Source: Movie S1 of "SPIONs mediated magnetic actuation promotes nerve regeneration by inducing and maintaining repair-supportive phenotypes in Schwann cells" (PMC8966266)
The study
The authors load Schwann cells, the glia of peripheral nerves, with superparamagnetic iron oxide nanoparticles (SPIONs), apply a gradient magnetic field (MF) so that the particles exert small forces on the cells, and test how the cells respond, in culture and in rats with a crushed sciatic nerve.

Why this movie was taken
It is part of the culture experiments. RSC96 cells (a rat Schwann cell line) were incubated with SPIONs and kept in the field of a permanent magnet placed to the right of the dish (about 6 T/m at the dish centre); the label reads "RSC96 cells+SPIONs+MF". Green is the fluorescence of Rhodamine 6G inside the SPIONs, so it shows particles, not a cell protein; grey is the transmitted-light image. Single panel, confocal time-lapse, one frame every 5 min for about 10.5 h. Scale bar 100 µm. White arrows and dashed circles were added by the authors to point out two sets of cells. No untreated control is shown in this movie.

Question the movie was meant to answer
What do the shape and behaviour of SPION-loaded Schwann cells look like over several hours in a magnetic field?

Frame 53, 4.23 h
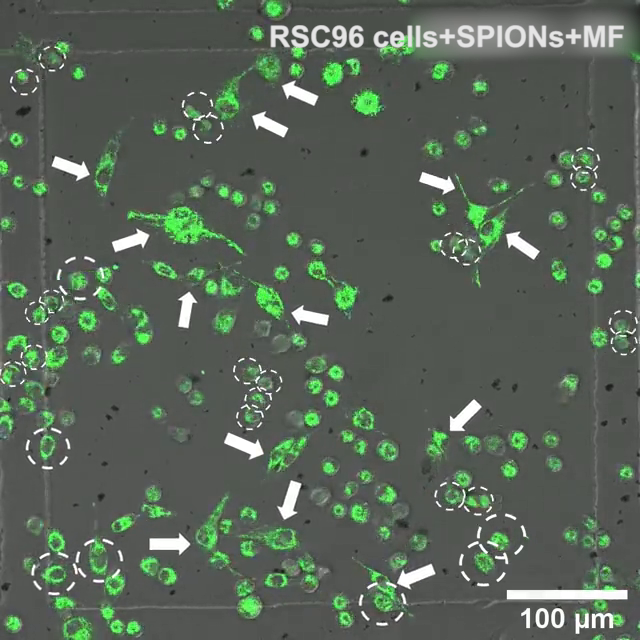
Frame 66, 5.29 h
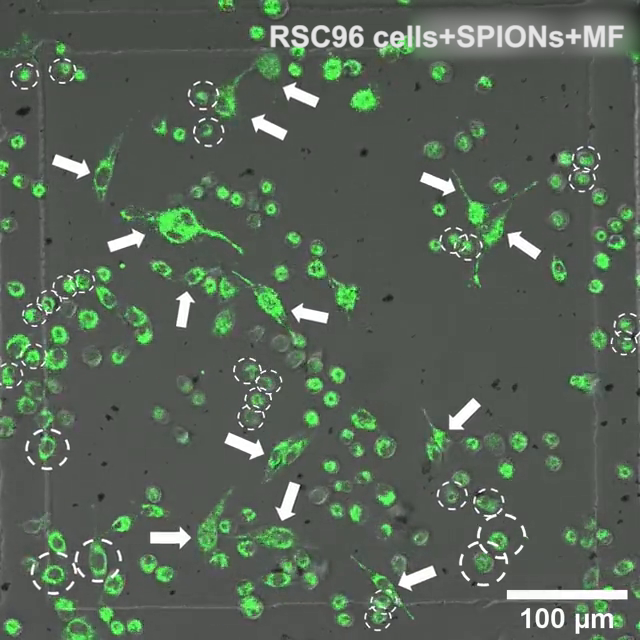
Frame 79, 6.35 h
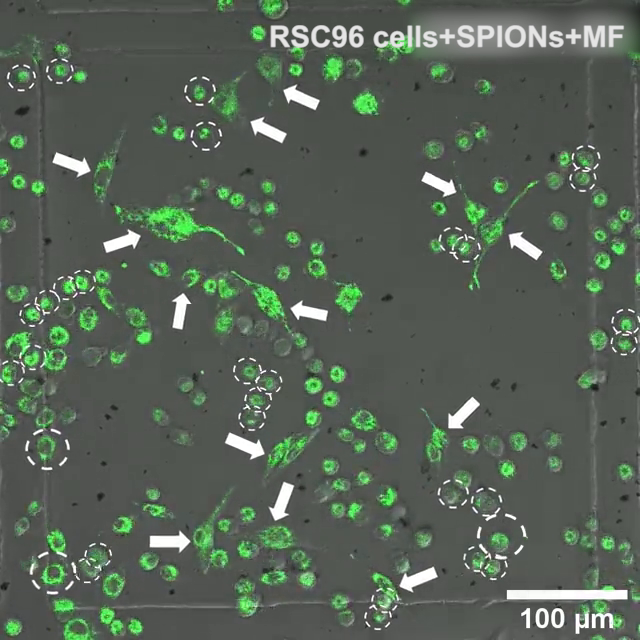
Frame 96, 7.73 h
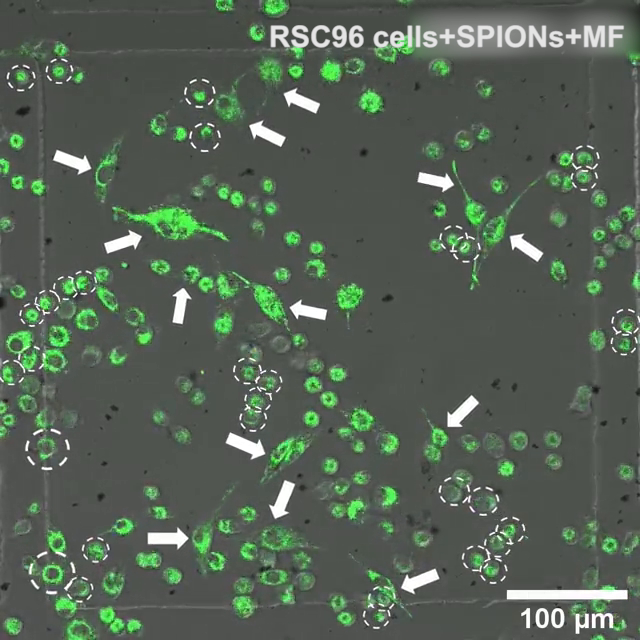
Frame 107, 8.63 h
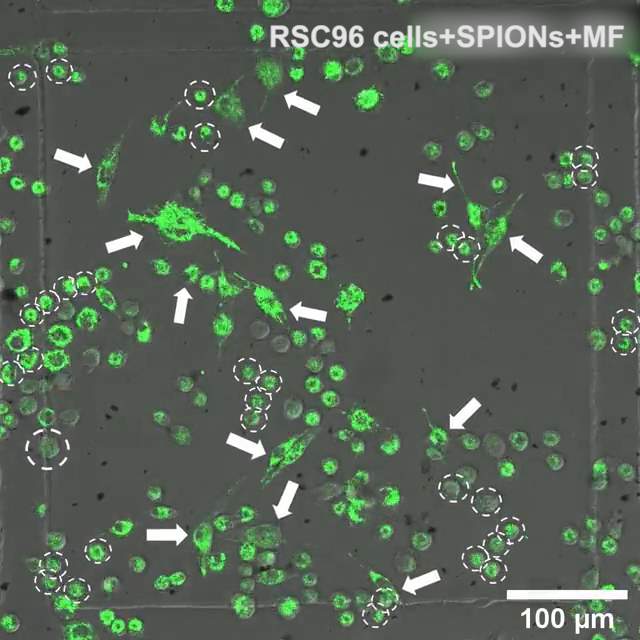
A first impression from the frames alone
A spindle cell that withdraws its arm to divide leaves a particle-bearing remnant near the old tip, which stays for about 6 h. The circled left-cluster spindle has a long particle-lined process until about 3.6 h. By 3.83 h only an outer fragment of that process is lit. By 4.15 h the cell is round and an isolated bright dot lies near the former tip. The dot may shift slightly over the next hour, then it stays in almost the same place to 10.50 h while the two daughters sit well away. Inference: mitotic retraction broke the arm and left a membrane-bound packet of particles stuck to the dish, like a retraction remnant or migrasome-like body. This would be a route for losing SPIONs and would mark old paths. If the packet is free of the cell, it is also an internal force probe, and it is not carried off toward the magnet. A free particle clump that settled there by chance is the main alternative.

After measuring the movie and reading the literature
Dividing cell's withdrawn arm leaves glowing fragment behind
In one event, as a particle-loaded glial cell line cell drew in a long arm before dividing, the outer part of the arm shrank to a bright bead that slid inward, crept back about 11-15 µm along the arm's old path, and then stayed there, apart from both daughter cells, for about five hours.

First the limits. This is one event: 1 of 3 arm-bearing circled dividers inspected, in the only time-lapse of cultured cells. There is no membrane label, field-off movie or particle-free movie, so severing, tether and magnetic effects are untested. Two other arm-bearing dividers left no lasting bright remnant.

Cells withdraw their arms and round up to divide. Here one such withdrawal leaves something behind, and the original frames show how it forms. Until 3.58 h a particle-lined arm segment runs beyond a round neighbour, in line with the circled spindle, to a tip at x~135. Over 25-30 min the tip comes in and the segment shortens; by frame 51 it is a compact spot next to the neighbour. The circled cell rounds at frames 50-51 and has two marked daughters at frame 55. No dot is seen there before and none drifts in, which speaks strongly against a clump that settled by chance.

One part of the first reading needs correction. The bead was not dropped at the old tip. It slid inward, then crept outward 11-15 µm, slowing with a time constant of about 38 min, and stopped 8-9 µm short of the old tip, where it stayed to 10.5 h. Static specks show no drift that could explain this. About half the displayed signal of the outer arm ends up in the bead; the other half is unaccounted for.

Outward is also toward the magnet, so 'not carried off toward the magnet' does not hold for that first period. A free bright bead should move much faster and not stop: with the authors' force per particle, the initial speed matches drag on only two to six particles. That estimate ignores surface friction and sticking. Recoil on a strand anchored near the old tip is the simplest account, at about 50%, but a magnetic pull ending in adhesion is not excluded. The arm also crosses a neighbour, and the bead overlaps it in frame 51, so the break itself is hidden and ownership by the circled cell is inferred.

A field-wide search found only this dot and one present from the start as lasting isolated bodies. The paper describes the movie only as showing elongation and proliferation, and Fig. 1 shows single time points. Migrasome-type bodies on retraction fibres and retraction fibres at mitosis are known. This is a single example of that family, with particles as an accidental tracer. Labels for membrane and adhesions, over many divisions with field on and off, would decide it.

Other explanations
1. Free SPION clump that settled or drifted in (3%). Against: no prior dot, and the bead forms where the arm collapses.

2. Magnet pulls a detached packet rightward until it sticks (10-15%). For: the outward motion is rightward and the magnet is on the right, so 'not carried off toward the magnet' is not supported for the first hour or so. Against: it slows and stops, and with the paper's 0.26e-4 pN per particle the initial 0.28 µm/min matches Stokes drag for only 2-6 particles, so a free bright bead should move far faster. That estimate ignores wall friction and adhesion, and particle number is unmeasured, so a weakly stuck bead or a magnetic pull on a tethered bead is not excluded.

3. Bead or arm belongs to the round neighbour it crosses (12%). For: they touch. Against: the segment lines up with the circled spindle and collapses as that cell rounds.

4. Migrasome proper (10%, a label that overlaps the best explanation). Position on a retracting arm fits; reviews give 0.5-3 µm and growth over hours on retraction fibres of migrating cells, whereas a whole segment condenses here in about 30 min and appears 3-5 µm (blurred).

5. Captured debris as cargo (not scored separately). A dark speck at (136,262), stable to about frame 26, is lost as the arm tip reaches it, and a dark edge accompanies the bead in frames 52-74. It may be shading.

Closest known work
Nearest: PMC11473597 (opened), migrasome and retractosome review: vesicles of about 0.5-3 µm on retraction fibres, left behind by migrating cells. Same: a body left on a withdrawn arm. Differs: here withdrawal accompanies division, the body is a condensed arm segment, and it moves before stopping.

PMC9950420 (opened): retraction-fibre swellings mature into migrasomes; a tension jump swells a membrane tube. Differs: no mitosis, no recoil of a loose bead in the passages read.

PMC9106588 (opened): mitotic cells keep retraction fibres with small integrin adhesions. Same: setting and a candidate anchor. Differs: no shed fragment in the passages read.

PMC7619237 (opened): elongated cells either retract protrusions and round, or keep them through mitosis. Differs: no severed fragment in the passages read.

PMC7815929 (opened): cut axons retract by internal tension resisted by adhesion. Differs: mechanical cut, neurons.

Left as new: one particle-labelled example of an arm segment that condenses at division, moves in and then out, and stays apart from the daughters. My searches were limited, so this is not a claim of priority.

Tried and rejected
A first crop was too low and showed a different dot at (203,372), present from frame 1; it was kept for comparison, though it is fainter and probably stuck, so it is a drift control and not a test of magnetic pull. A blob tracker run backward from frame 130 jumped onto the neighbour before frame 55, so those positions were discarded and the dot re-tracked with the neighbour masked. Phase correlation for drift was corrupted by moving cells and drawn arrows and replaced by stable dark specks. The corridor sums of a check include neighbour signal and were replaced by masked sums. The thin line of frames 48-54 is not used as proof. A faint tip fragment near another, arrow-marked cell (frame 70) was not pursued; an arm is seen there again by frame 100. The other circled dividers, beyond the three arm-bearing ones, were not all inspected one by one.

